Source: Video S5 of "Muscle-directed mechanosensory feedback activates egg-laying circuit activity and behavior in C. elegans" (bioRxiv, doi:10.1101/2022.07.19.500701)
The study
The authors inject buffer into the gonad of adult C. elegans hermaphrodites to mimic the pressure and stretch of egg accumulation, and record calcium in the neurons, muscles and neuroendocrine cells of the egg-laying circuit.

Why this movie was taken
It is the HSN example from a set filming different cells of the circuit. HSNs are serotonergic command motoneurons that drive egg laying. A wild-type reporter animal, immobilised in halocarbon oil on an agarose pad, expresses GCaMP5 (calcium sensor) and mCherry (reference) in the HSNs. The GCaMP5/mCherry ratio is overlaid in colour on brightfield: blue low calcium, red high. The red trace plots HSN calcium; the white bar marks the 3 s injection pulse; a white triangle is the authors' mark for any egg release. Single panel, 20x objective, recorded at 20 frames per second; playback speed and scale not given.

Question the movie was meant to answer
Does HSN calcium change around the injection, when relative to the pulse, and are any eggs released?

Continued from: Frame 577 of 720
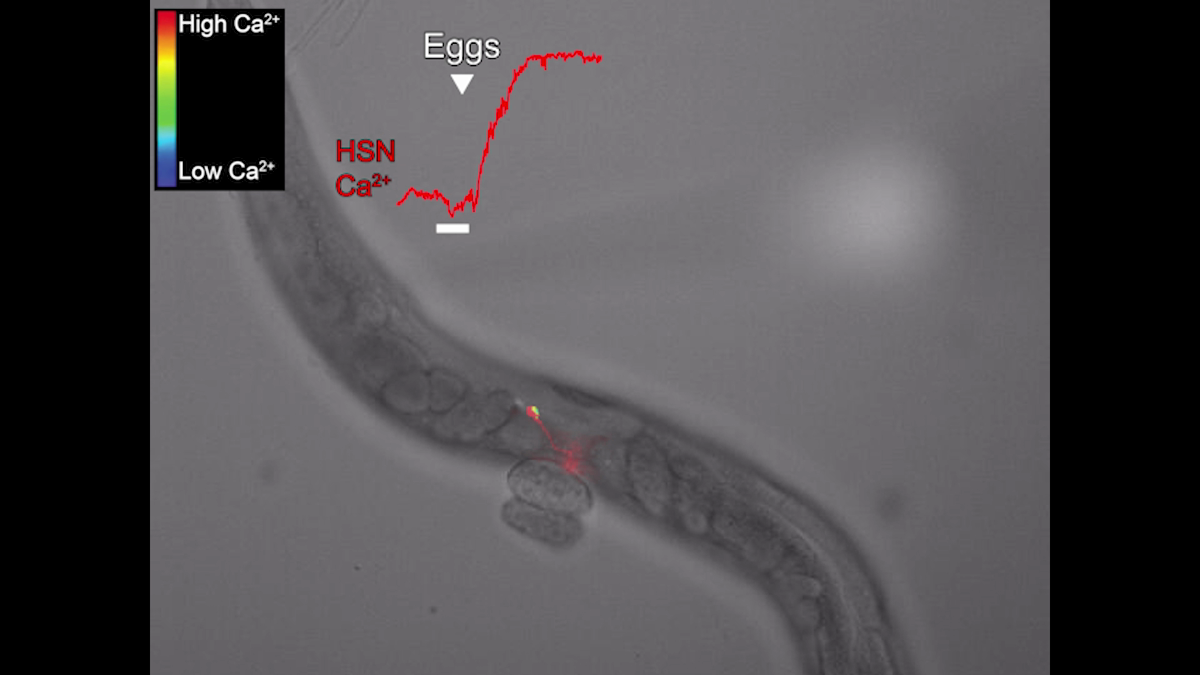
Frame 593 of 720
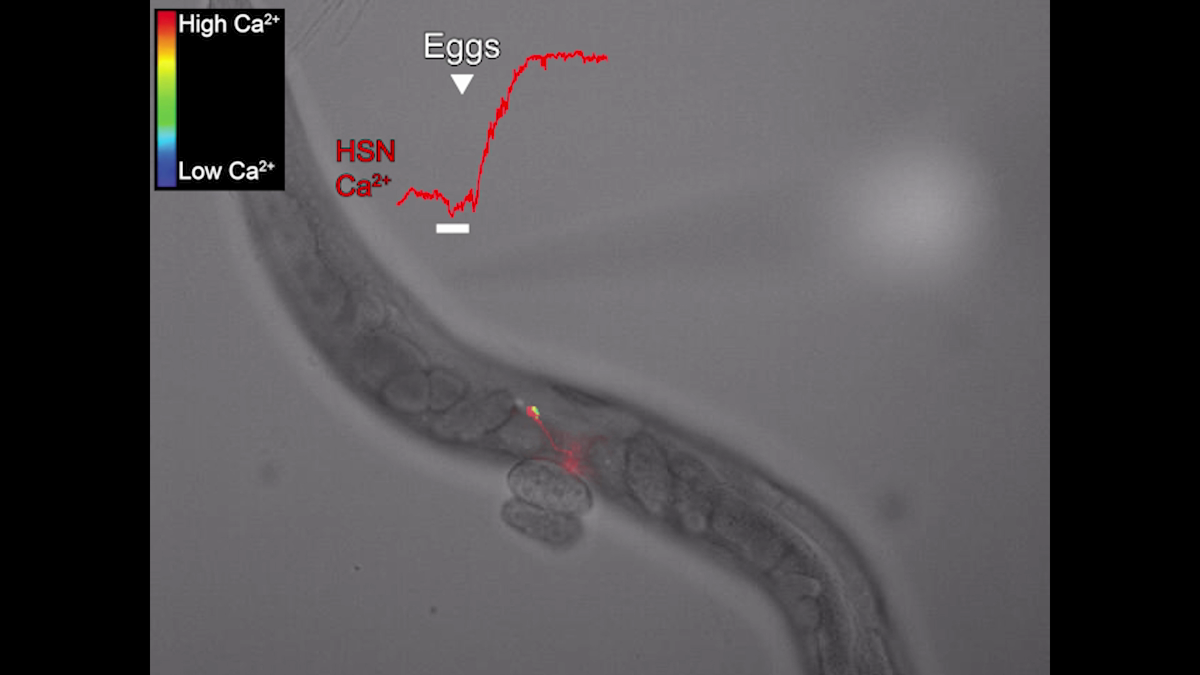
HSN stays in its high-calcium state with no visible change over this further half second or so. The trace is nearly 18 s past the end of the pulse and sits only a few percent of the total rise below its highest point, which is too small to call the start of recovery. The probable cell body keeps its intermediate-to-high GCaMP5/mCherry mix, and the process and vulval branches keep a high ratio. Ongoing calcium entry or very slow clearance still fits.

The embryos and the two laid eggs hold their positions, and no third egg emerges. The one thing that moves lies outside the animal: the defocused bright spot, with the needle's faint shadow, keeps drifting away from the worm. The needle is probably being withdrawn or lifted, though a droplet in the oil could look similar. The body and HSN do not shift with it, so if this is withdrawal, the sustained calcium does not depend on continuing needle contact, at least over this short time.

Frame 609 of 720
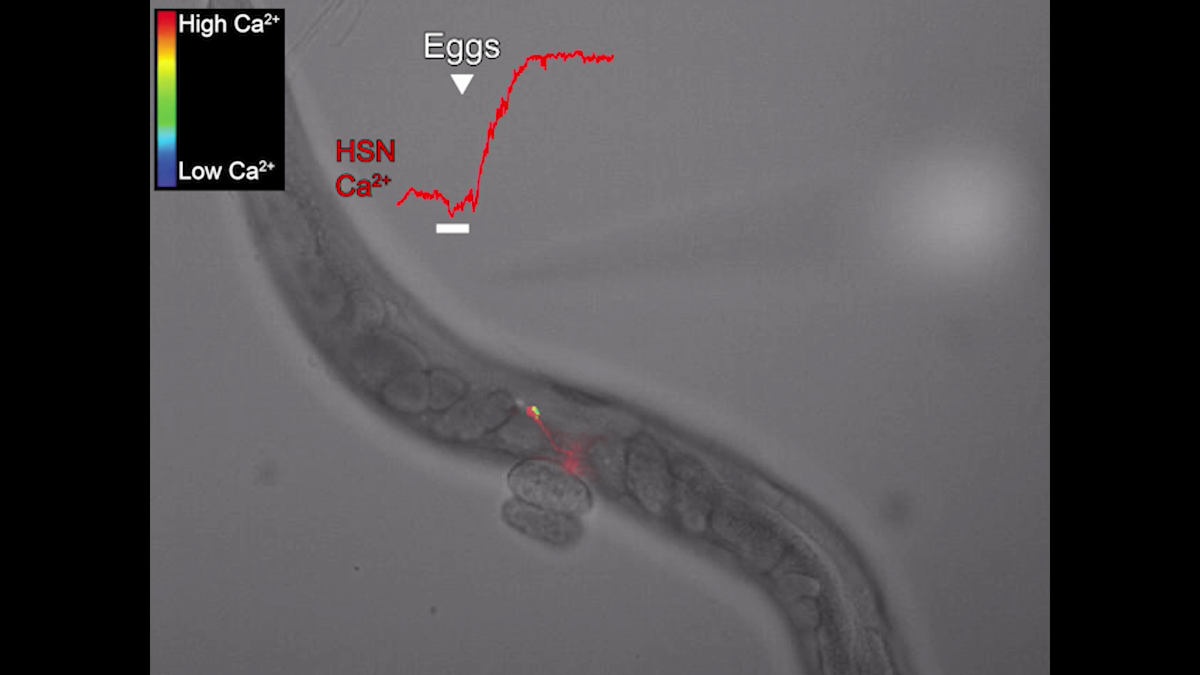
HSN calcium did not visibly change: the trace runs flat at its plateau to about 18.5 s after the pulse ended, and the probable cell body keeps its intermediate-to-high GCaMP5/mCherry mix. Calcium entry is probably still matching removal, though very slow clearance or a saturated sensor would look the same.

The wedge-shaped shadow and bright spot retreat together from the worm, mostly in one quick step and then slowly, which favours a needle being withdrawn over a drifting droplet. The animal's outline, the retained embryos and HSN do not move with it, and the body shows no obvious deflation. Some injected fluid may therefore still be stretching the uterus, so the persistent calcium cannot yet be separated from residual stretch, only from visible needle movement. The two laid eggs stay at the vulva and no third emerges.

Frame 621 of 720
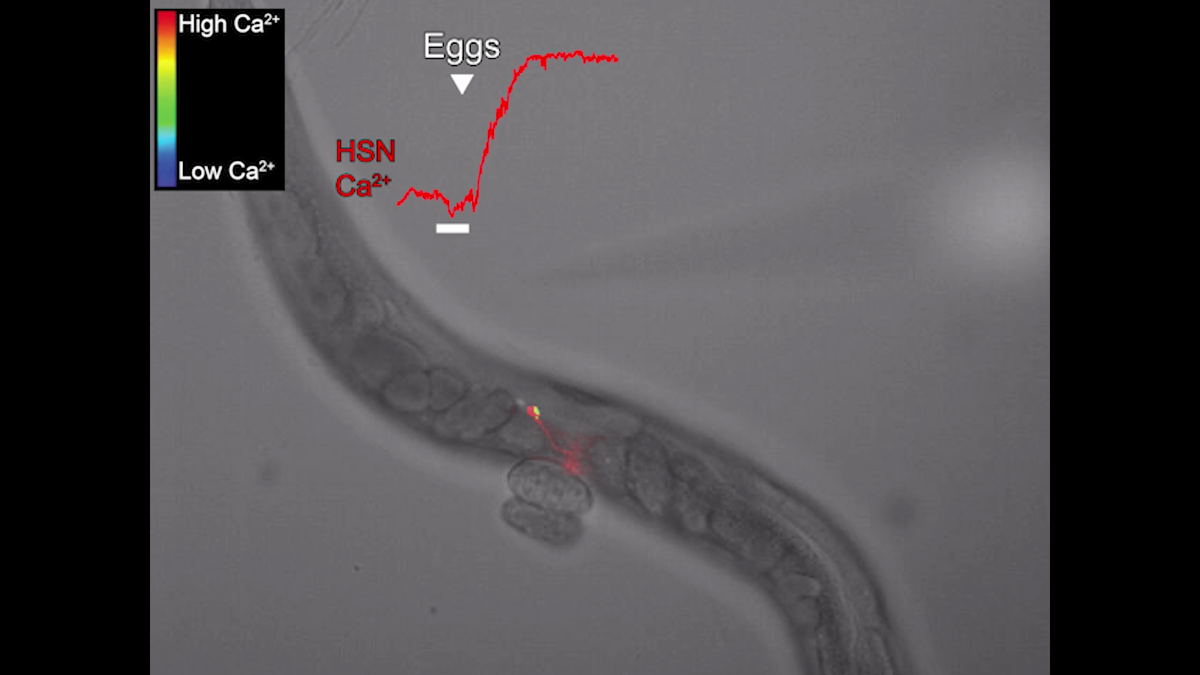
HSN calcium did not visibly change: the trace stays on its plateau to about 19 s after the pulse ended, with only noise-sized ripples, and the probable cell body keeps its intermediate-to-high GCaMP5/mCherry mix.

The needle's defocused shadow keeps retreating steadily and its tip now appears clear of the animal, yet the body wall, the embryos in the uterus and HSN stay still. Ongoing needle contact therefore looks still less likely to be sustaining the calcium. Stretch from retained buffer, muscle feedback or HSN's own continued firing probably does so, with slow clearance or sensor saturation still possible; internal pressure is not measured, so these cannot be separated here. The two laid eggs remain at the vulva and no third emerges, so high HSN calcium still brings no further release.

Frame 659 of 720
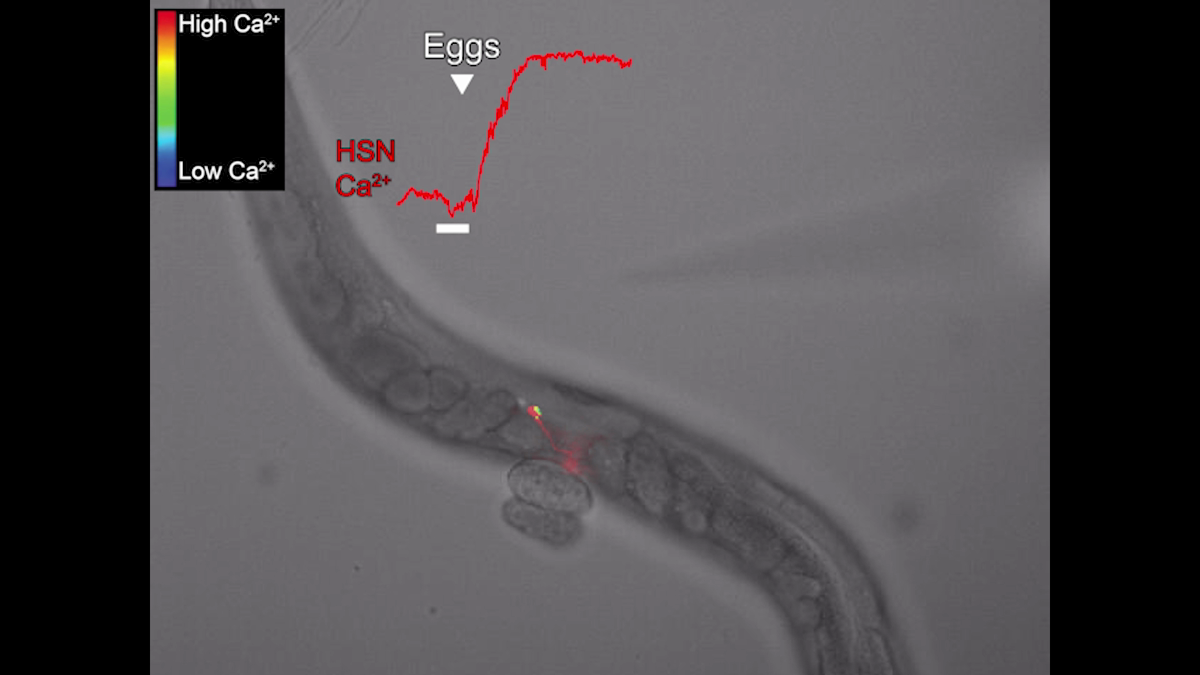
HSN remains strongly active nearly 21 s after the pulse ended, but its calcium may be starting to sag. Over this further second or two the trace slips to about 9% of the total rise below its peak, then partly recovers to about 6%, compared with about 5% in the last note. The probable cell body still shows its intermediate-to-high GCaMP5/mCherry mix, so this is at most the beginning of a slow decline and may be only a ripple. Calcium entry may be just falling behind removal as HSN firing eases, though mild bleaching or ratio drift could produce so small a slope.

The needle keeps withdrawing, well clear of the animal, while the body wall and retained embryos stay still. HSN calcium does not fall abruptly as it leaves, so the activity probably rests on something inside the animal, such as retained stretch, muscle feedback or HSN's own excitability. The two laid eggs stay at the vulva and no third emerges.

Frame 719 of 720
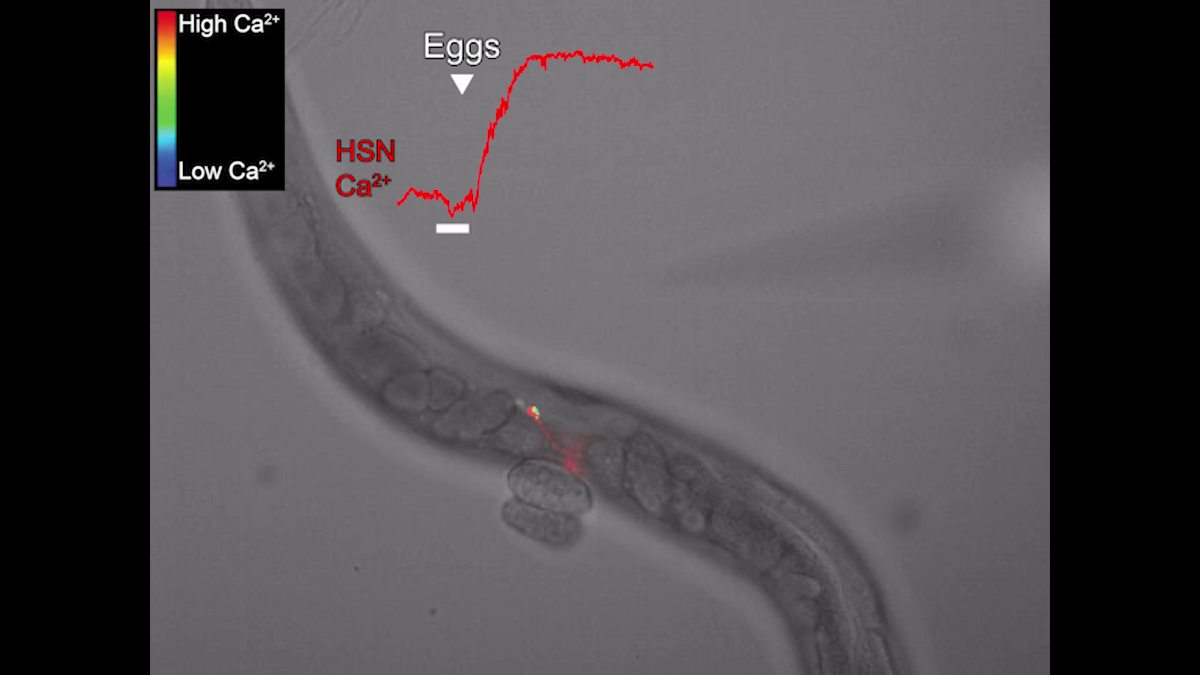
HSN remains strongly active to the end of the recording, about 23 s after the pulse, while its calcium eases down slowly. The slight sag suspected in the last note continues: the trace now sits about 10% of the total rise below its peak, with no sudden drop or new surge. The probable cell body keeps its intermediate-to-high GCaMP5/mCherry mix, so this is not recovery. Firing or calcium entry may be weakening slightly, though bleaching or ratio drift could give the same slope. The needle stays clear of the animal, and the retained embryos and laid eggs stay put.

Overall, injection is followed by a large, lasting HSN response, but two eggs pass through the vulva within about a second after the pulse ends, before calcium climbs steeply. HSN was therefore probably recruited by stretch or by feedback from the vulval muscles rather than triggering these releases. One animal without muscle recordings cannot separate those routes, nor explain why high HSN calcium brings no third egg.

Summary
The HSN motoneurons normally excite the vulval muscles, and the retained embryos and uterine stretch can feed back onto HSN. Times here are scaled to how long the 3 s pulse bar takes to grow. For about 4 s before injection, HSN calcium stays low and uneven. During the pulse the body fills out, the needle-side embryos are pushed toward the vulva and those beyond it slightly away, and HSN calcium dips rather than rises. The vulva begins to part as the pulse ends, the first egg is expelled about 0.6 s later, and a second follows within about 0.3 s, though its trailing end stays at the vulval lips for nearly 2 s. About 2 s after the pulse, HSN calcium climbs steeply. It is half-way up about 7 s after the pulse began, reaches a plateau about 8.5 s after the pulse ended, and has eased only about 10% below its peak when the movie ends, about 23 s after the pulse. No third egg leaves, although embryos remain. Needle withdrawal, from nearly 17 s, does not abruptly change HSN calcium. Vulval muscles responding to stretch, helped by pressure, probably produced the release, with HSN recruited afterwards by stretch or muscle feedback.

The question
The movie answers this clearly for one animal. HSN calcium shows a large, sustained rise, but after the pulse rather than at its onset. Two eggs pass through the vulva, both before the steep climb; the second swings clear of the lips just as the climb gets under way. Frames 1–121 give the baseline, 121–149 show no immediate response, 203 shows the first egg with the trace still low, 209 the second, 237–293 the start of the climb, and 383–719 the sustained response.

The bar is drawn about a third too long against this trace, so reading times along the plot would place the first egg inside the pulse and the HSN climb only half a second after it. The frames themselves put both later. The movie only partly addresses cause: the order argues against a large HSN burst triggering release, but muscle activity and pressure were not recorded. In the companion movies, uv1 calcium climbs during the pulse and VC calcium rises at about its end, so HSN looks late by comparison, with one animal per cell type. Other work places the vulval muscles among the first cells to respond to injection [PMC12633729].

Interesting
1. HSN calcium dips late in the pulse, before rising. This could reflect brief inhibition, or tissue movement and defocus. Egg passage activates uv1 cells, whose tyramine inhibits HSN through LGC-55 [PMC5142809], but this dip precedes the first egg. Confidence is low. Repeat with a calcium-insensitive fluorophore in both channels, and in animals lacking LGC-55.

2. HSN stays near its peak for about 15 s, including during needle withdrawal, whereas HSN transients in behaving animals last about 4 s at half-maximum [PMC5142809]. Retained stretch, muscle feedback or self-sustained firing could maintain it. The persistence is certain; its cause is not, and slow clearance or sensor saturation remains possible. The vulval branches dim by nearly half over this time while their ratio stays high, so bleaching, focus or local calcium change may also play in. Silence the vulval muscles during the plateau, record HSN voltage, and follow recovery for longer.

3. High HSN calcium brings no third egg, and no embryo clearly occupies the uterine space directly above the vulva after release. In behaving animals too, only about 11% of HSN transients accompany an egg [PMC5142809]. HSN drive may be ineffective without an embryo in position, or without enough pressure or muscle contraction. Confidence is low to moderate for the gap, since a blurred rounded shape lies just beside it, and low for the explanation. Image vulval muscle calcium with embryo position in several focal planes, and give a second pulse during the plateau.

